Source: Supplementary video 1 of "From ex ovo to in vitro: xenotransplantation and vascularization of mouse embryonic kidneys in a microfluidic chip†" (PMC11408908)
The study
The authors build a small three-lane PDMS microfluidic chip that can be placed on the chorioallantoic membrane (CAM) of a chicken embryo grown outside its shell (ex ovo), and later moved to in vitro culture, to test it as a host for mouse embryonic kidneys.

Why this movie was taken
It shows the first design, Prototype A, without a kidney. The middle channel is meant for fibrin hydrogel with added VEGF; the lateral channels are for culture medium. The plastic floor facing the CAM has two 1 mm openings, and a 1 mm port is punched in the PDMS at the centre of the middle channel. Live colour light microscopy, seen from above, with no fluorescent marker; red is the natural colour of chicken blood. Single view, with on-screen text and a boxed region in some frames; framing shifts during the film. Scale bar 200 µm. Time on the CAM and frame interval are not stated.

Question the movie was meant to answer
What is present in and around the chip on the CAM, and does anything move there?

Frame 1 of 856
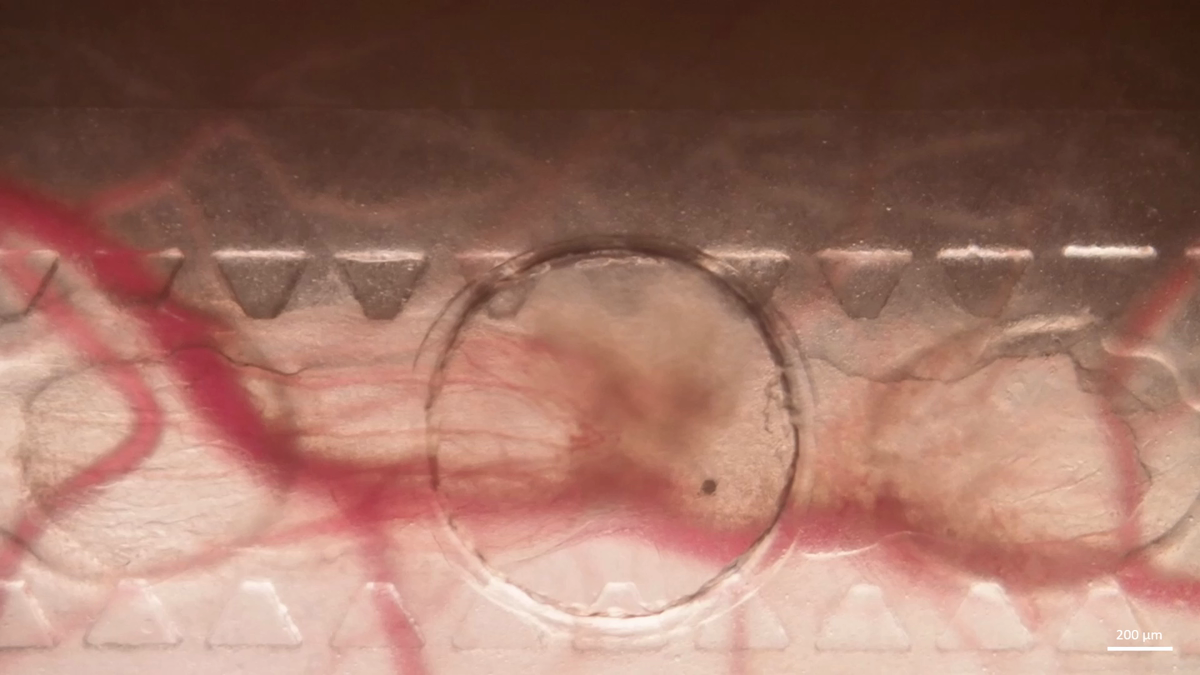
The chorioallantoic membrane (CAM) is the chick embryo's gas-exchange organ, made by fusion of chorion and allantois. The embryonic heart drives blood through its arteries, a dense capillary plexus and its veins, and haemoglobin in the nucleated red cells gives the vessels their contrast here. The chip rests on this membrane, with two floor openings as the routes by which tissue can enter the middle channel. From other work, VEGF makes endothelial cells migrate, divide and sprout, while fibrin gives them a matrix to invade. With no kidney present, the test is whether the CAM alone can supply the channel with tissue and perfused vessels.

The CAM already looks well vascularised: broad, blood-filled trunks branch and pass beneath the chip, blurred as if they lie deeper than the posts. Much finer red strands run along the channel between one floor opening and the central port, and are sharper, so they probably lie nearer the channel, perhaps within it. They converge on a hazy brownish mass under the port, which could be ingrown CAM tissue, altered fibrin or old leaked blood. An irregular border along the channel may mark the edge of gel or tissue. Retained blood colour suggests filled vessels, but one still frame cannot show flow, vessel depth or artery-vein identity.

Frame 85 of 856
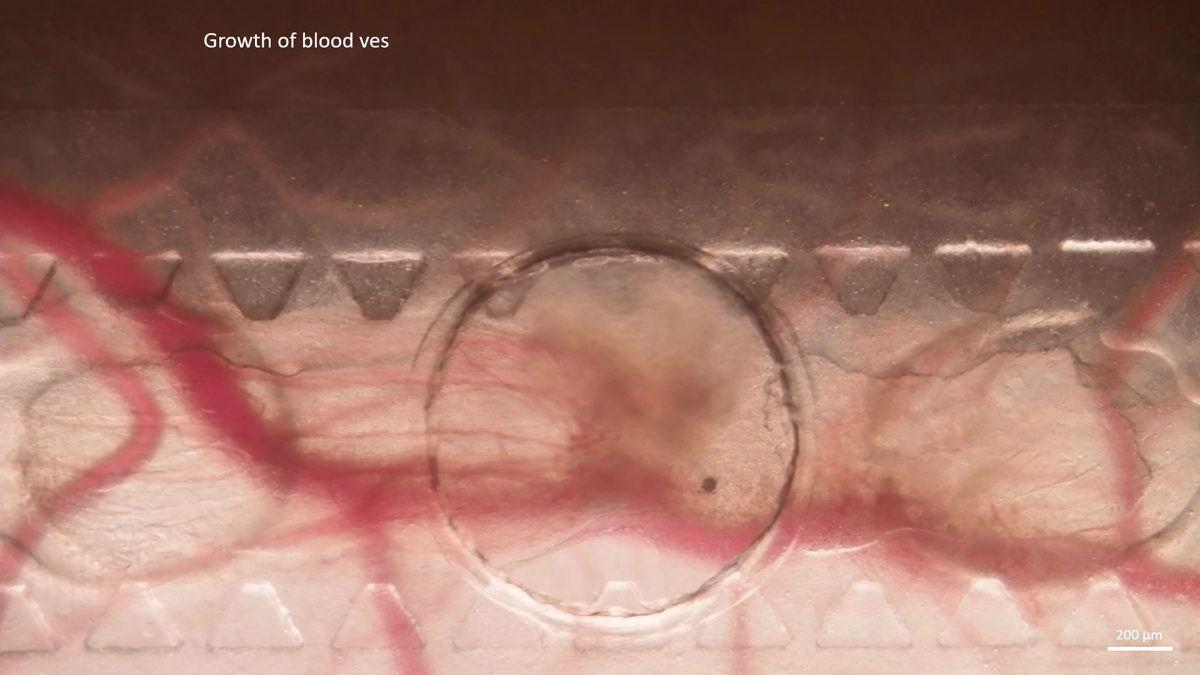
The chick capillaries near the port are already perfused. Once the opening still gives way to live film, at about frame 20, patches of denser and sparser red-cell packing run along the central fine strand, away from the brownish mass and toward the floor opening, at roughly 6–9 µm per frame relative to the vessel wall. A thin vessel overlying the deep trunk under the port carries blood the opposite way, so this bed probably has both inflow and outflow, driven by the embryo's heart.

The network itself holds its form: trunks keep their branching, the strands neither lengthen nor branch, and the brownish mass does not spread. The authors' caption, still being typed ("Growth of blood ves…"), presents the vessels as growth. If so, it came before this footage: in other systems, endothelial sprouts advance by micrometres to tens of micrometres per hour, too slow to see if this is real-time film, though the frame interval is not given. VEGF in the fibrin probably encouraged it.

Vessels and chip also move together by several micrometres, with a faint rhythm of about eight frames, and turn by about half a degree near frame 35–40. A beating heart rocking the membrane and a small embryo or dish movement would fit.

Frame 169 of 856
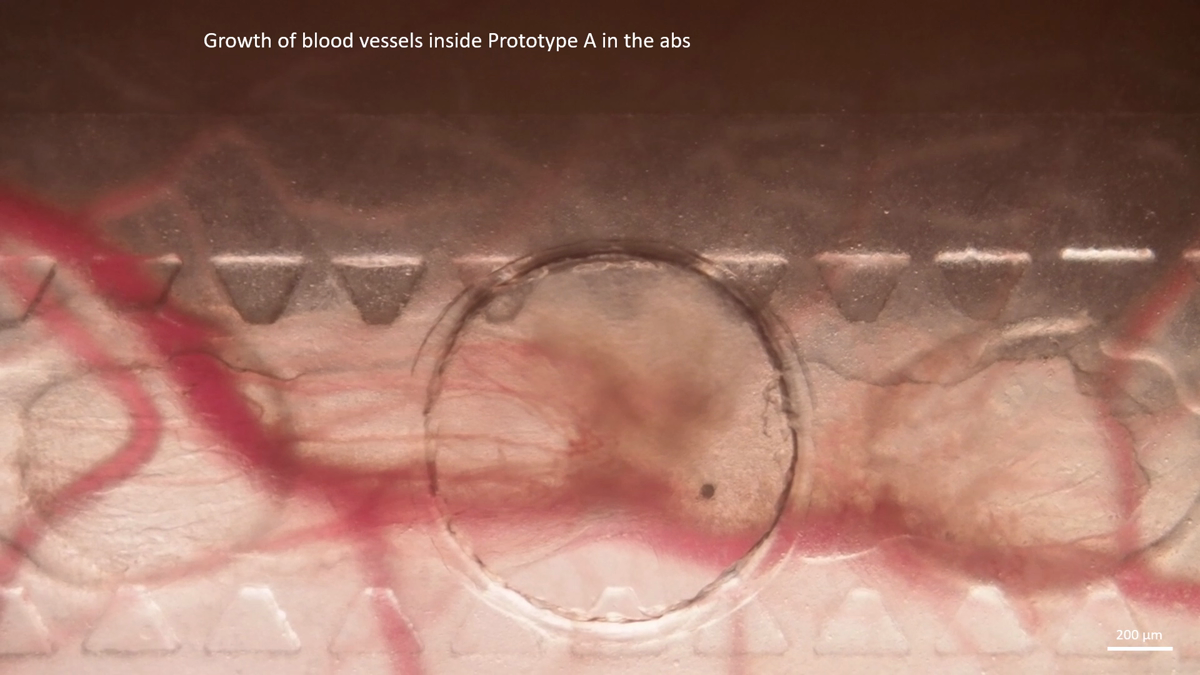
Blood keeps flowing through the chick capillaries, while the vessels show no growth, regression or leakage: the strands reach the same points and the brownish mass keeps its outline. Red-cell patches still run along the central strand from the brownish mass toward the floor opening, and along the thin vessel over the deep trunk in the opposite direction.

Membrane and chip shift together by roughly 20 µm near frame 105, after turning back by about a third of a degree near frame 90, and then largely hold. On top of this they rock by roughly 7 µm about every eight frames, with a minute rotation each time. The heartbeat is the likeliest driver of so regular a motion; at 30 frames per second, which is not stated, it would be about 220 beats per minute, within the 206–231 known for chick embryos on days 11–19 (PMC6891743).

The tissue is uneven along the channel. On one side of the port, strands run nearly parallel to the channel axis, perhaps because confinement or tension in the fibrin guides endothelial growth. At the opposite opening, the tissue is mottled, with fewer distinct vessels, a blurred trunk that is probably deeper, and no flow that can be followed. The caption now places growth "inside Prototype A", but one overhead view cannot prove the strands' depth.

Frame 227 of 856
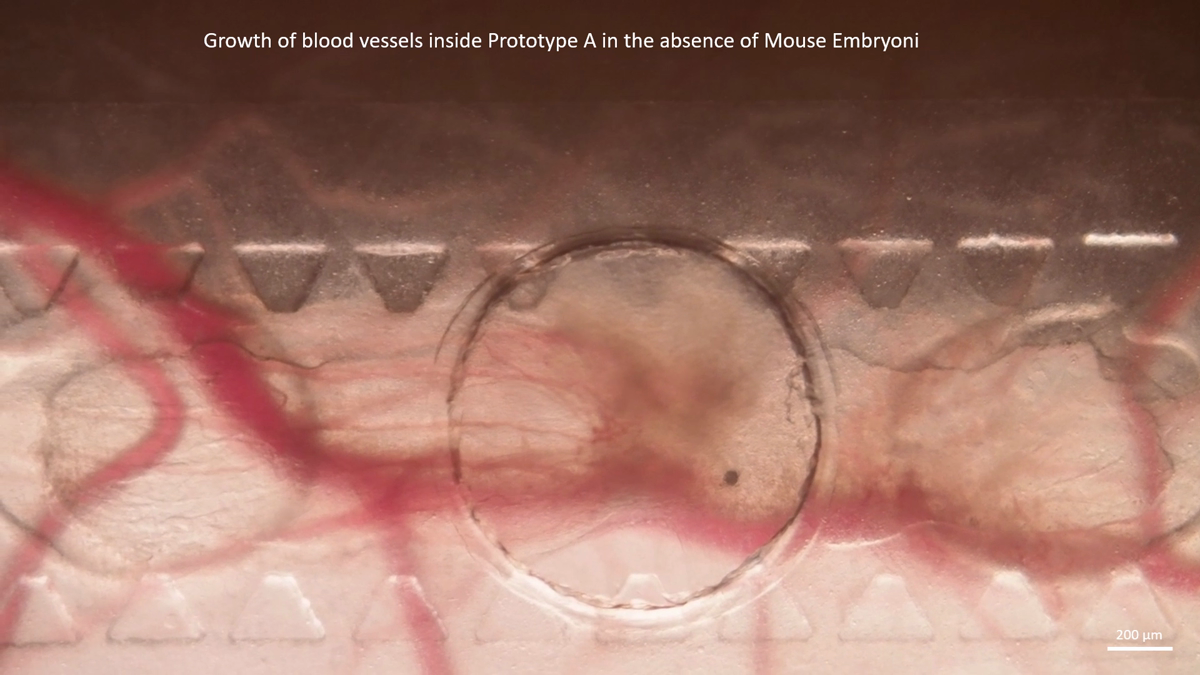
Red cells continue to stream along the central fine strand toward the floor opening and the opposite way in the thin vessel over the deep trunk, so the capillary bed stays perfused. The vessels themselves do not change: no strand extends, no trunk visibly dilates or narrows, and no blood leaks into the channel.

Membrane and chip rock gently about every eight frames, as a heartbeat would produce, and then from about frame 209 move together by roughly 80 µm, still travelling at the last frame. Deep trunks, fine strands, brownish mass and posts keep their alignment, so the tissue does not slide against the chip. This larger displacement has no beat-like return, and the view turns by about 0.3° with it. A stage moving in a straight line would not turn the sample, so embryo or amnion movement, or someone shifting the dish, fits better.

The caption now reads "in the absence of Mouse Embryoni…", so any vessels in the channel are chick-derived; their ingrowth would need only host endothelium and the supplied fibrin and VEGF, without kidney signals.

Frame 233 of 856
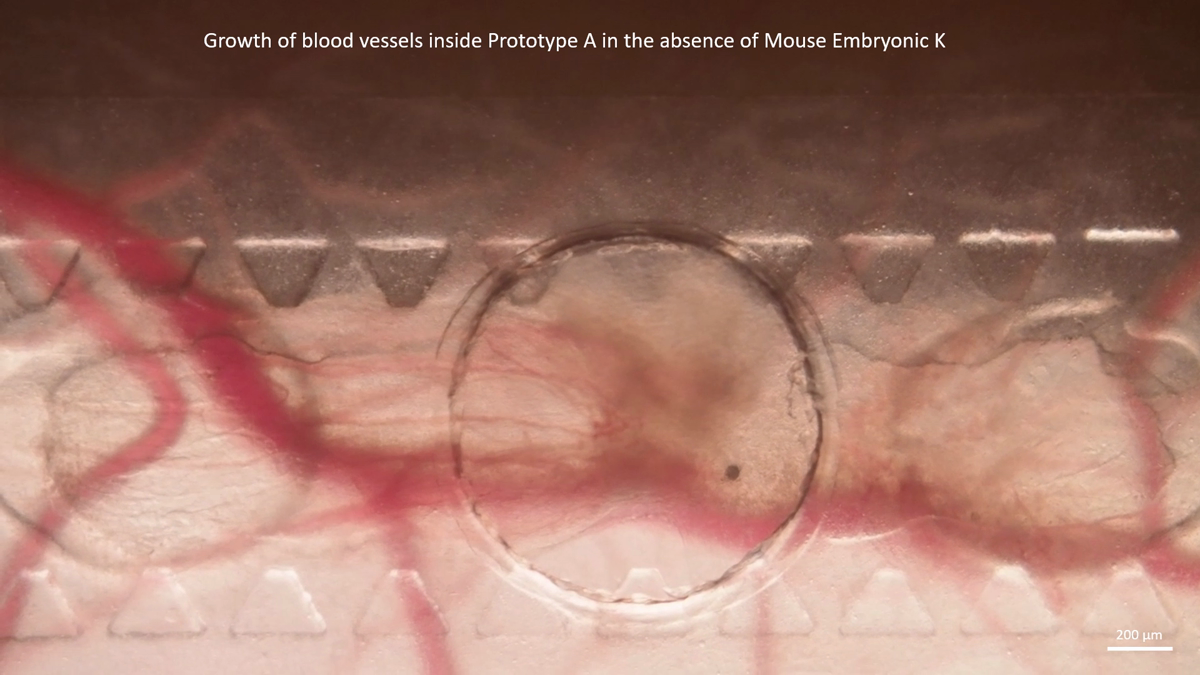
The CAM vessels and channel tissue do not remodel over these six frames. The fine strands reach the same points in the brownish mass, the trunks keep their calibre, and the mottled tissue at the opposite opening gains no new vessel. Even if the strands are still sprouting, endothelial advance would be hard to detect over so few frames unless each one spanned a long time.

Membrane and chip are displaced together by only about 15 µm. They nearly pause at first and then gain speed again, now across the channel instead of along it. Strands and posts stay aligned, so tissue and chip move as one unit, but this does not prove that the tissue is anchored inside the channel. Embryo or amnion movement and a stage or dish adjustment remain possible, and the interval is shorter than one of the eight-frame rocking cycles seen before, so it cannot show a beat. It is also too short to judge flow by itself, but the blood columns look unchanged from the perfused state already seen.

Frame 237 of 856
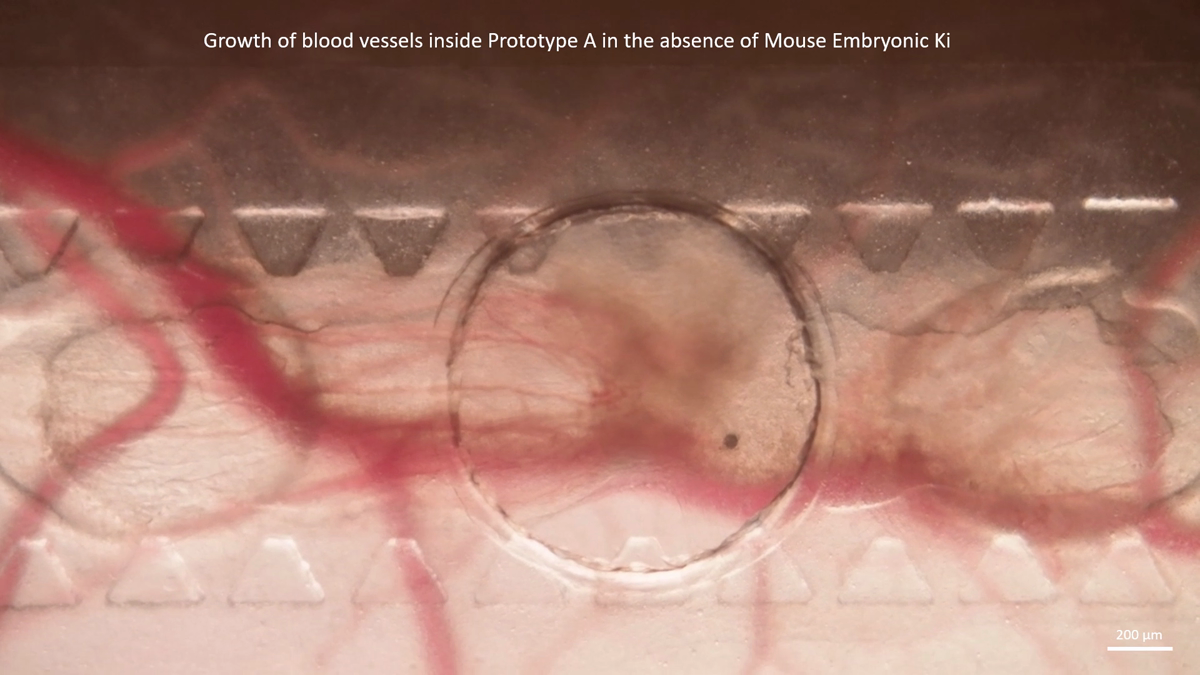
The CAM and the chip move together across the channel by roughly 100 µm within four frames, about half in each pair of frames. Deep trunks, fine strands, the brownish mass and the posts all shift by the same amount and without measurable turning, so the vessels are neither stretched nor pulled against the chip.

A straight shift this large and fast suits a stage or camera adjustment, although an embryo kick or amnion contraction could carry membrane and chip the same way. It is more than ten times larger than the rhythmic rocking of several micrometres seen earlier, so it is not simply another heartbeat. These frames show only a one-way shift.

The vessels' calibre, branching and filling do not change. The displacement of the whole bed says nothing about blood flow or growth; flow has to be judged by red cells moving relative to the vessel walls, as it could be in the preceding steadier frames.

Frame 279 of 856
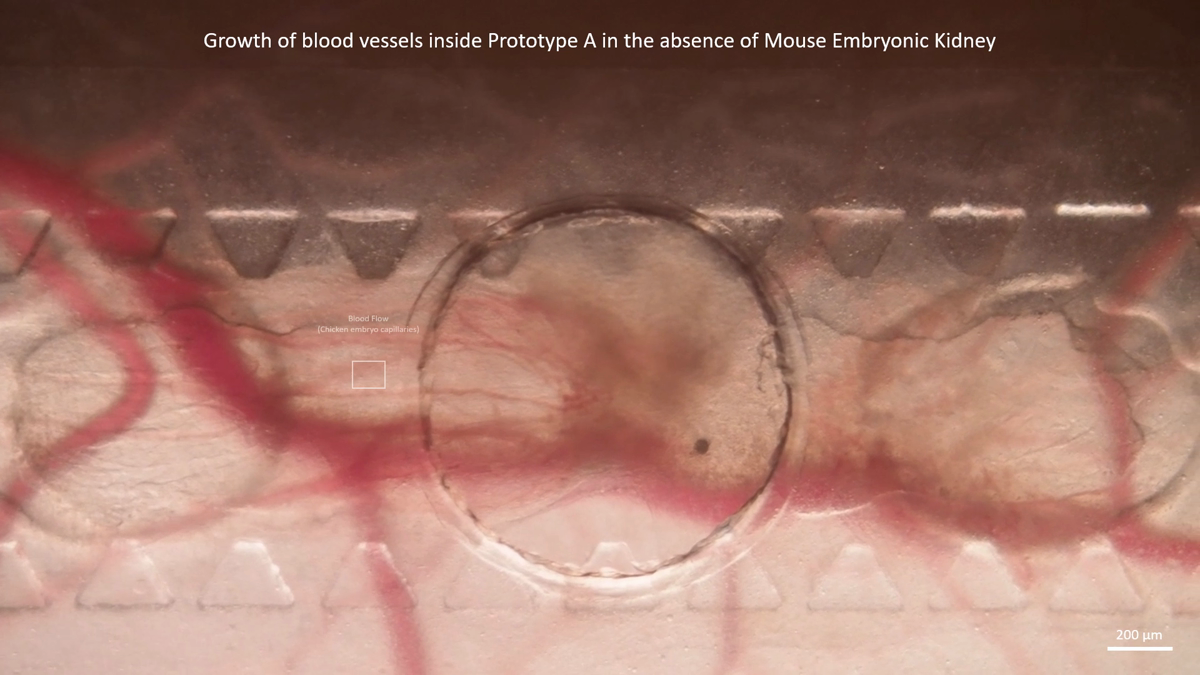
The fine strands between the floor opening and the port carry flowing chick blood, as the authors' new label, "Blood Flow (Chicken embryo capillaries)", says. Red-cell patches move along the central strand away from the brownish mass and toward the floor opening, while the thin vessel over the deep trunk carries blood the other way. A blind sprout cannot carry through-flow, so the central strand must be fed from within or beneath the brownish mass, where vessels probably loop, join or pass out of view. The box around the label is still enlarging as it fades in, so its size is not a vessel length.

Vessel branching and filling are unchanged. After the last of the shift across the channel, membrane and chip rest apart from rocking by about 10 µm roughly every eight frames, as a heartbeat transmitted through the membrane would produce. From about frame 267 they travel together by roughly 90 µm along the channel and begin to turn slightly. That larger travel is not a beat; embryo or amnion movement, or handling of the dish, would fit the turning better than a straight stage shift.

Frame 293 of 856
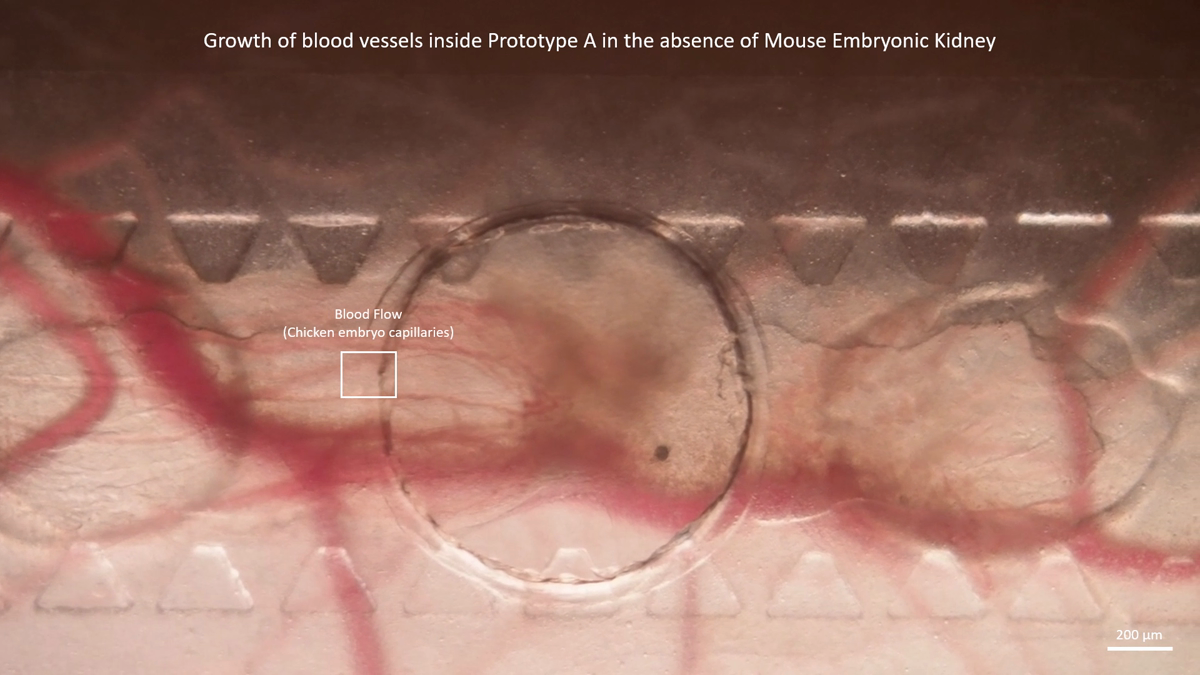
The perfused chick vessels keep their form while membrane and chip travel along the channel together by about 120–130 µm, slowly at first and then faster, with no return stroke. Deep trunks, fine strands, brownish mass and port keep their alignment, so no strand is pulled out or lengthened. The whole view also turns by about 0.3° as it travels. A stage moving in a straight line would not turn the sample, so the membrane and chip, or the dish holding them, probably moved; embryo or amnion movement and handling both remain possible.

The "Blood Flow" box reaches its full width of about 175 µm. It stays fixed while the tissue passes beneath it and now overlaps the port edge, so it marks a general site rather than one vessel segment.

Red-cell patches still advance along the central strand toward the floor opening, at a speed distinct from the motion of the tissue, so the flow is not an effect of the travel. In the thin vessel over the deep trunk they advance the opposite way, which a shared displacement could not produce.

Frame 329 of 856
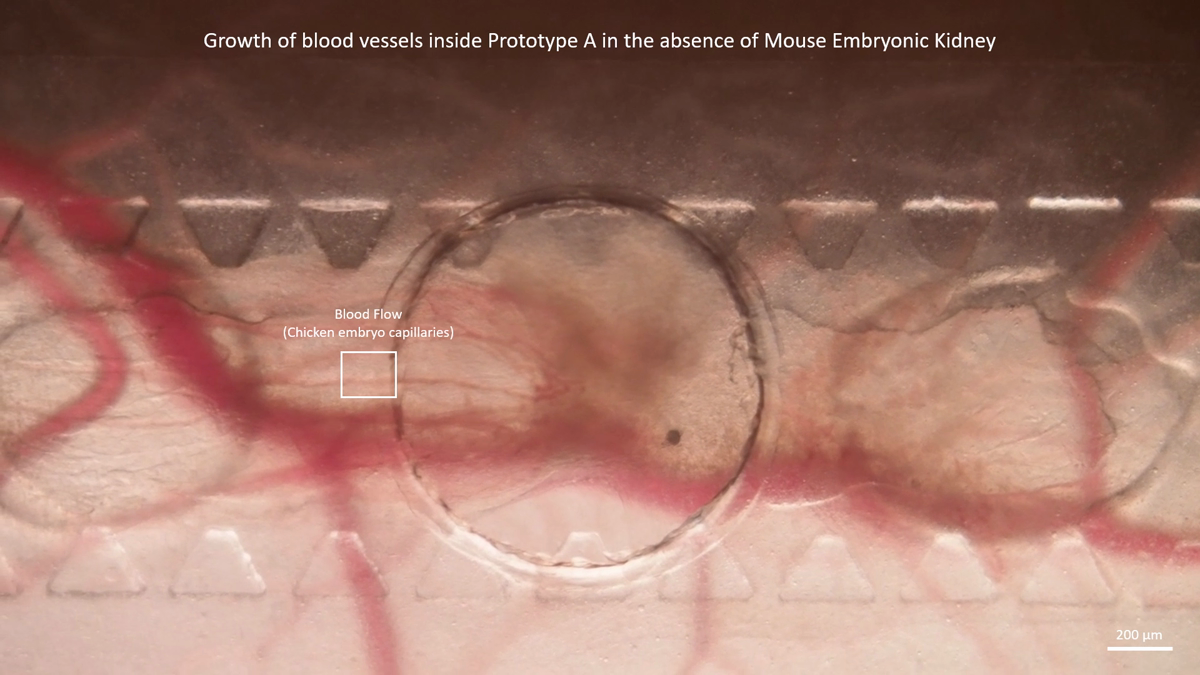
Blood continues to flow through the chick capillaries: red-cell patches run along the central strand toward the floor opening, and the other way in the thin vessel over the deep trunk. The vessels neither grow nor change calibre; the fine strands keep their branching up to the brownish mass, and the mottled tissue at the opposite opening gains no new vessel.

Membrane and chip first finish the earlier travel, moving about 20 µm further along the channel, and then reverse by about 35 µm by frame 310. After a pause they take a larger oblique step near the end, mainly across the channel. The net displacement is about 60 µm. Trunks, strands and port keep their alignment, so no tissue is stretched. Reversals and steps of this size with pauses between them are too irregular for a heartbeat; embryo or amnion movement, or someone repositioning the dish or stage, would fit.

The "Blood Flow" box now lies almost clear of the port edge and encloses the central strand between the port and the floor opening, so the label here marks a vessel in which red cells do move.

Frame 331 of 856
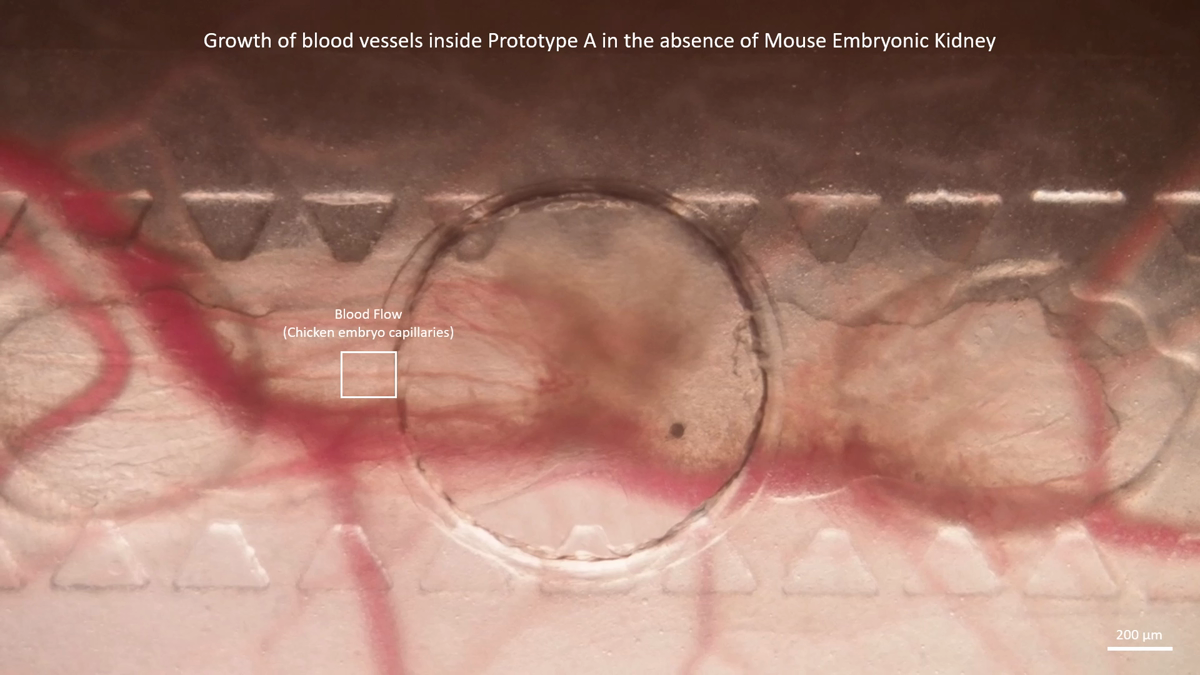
The chick vessels do not change over these two frames: trunks, fine strands and the brownish mass keep their form, as expected if growth takes hours and the frames are close in time. Membrane and chip continue the step that began at the end of the last interval, moving together by roughly 25 µm in the same oblique direction, mostly across the channel. Deep trunks and posts shift by about the same amount and without turning, which fits translation of the whole view, probably a stage or camera adjustment, though an embryo movement carrying the membrane and chip could look the same.

In the opposite floor opening, the thin oblique lines carry little or no blood colour, unlike the perfused strands near the "Blood Flow" box. They are perhaps folds or fibres in membrane or gel, though poorly filled capillaries are possible. Two frames are too few to follow red cells, but no directed movement was apparent along these lines in the preceding longer intervals either.

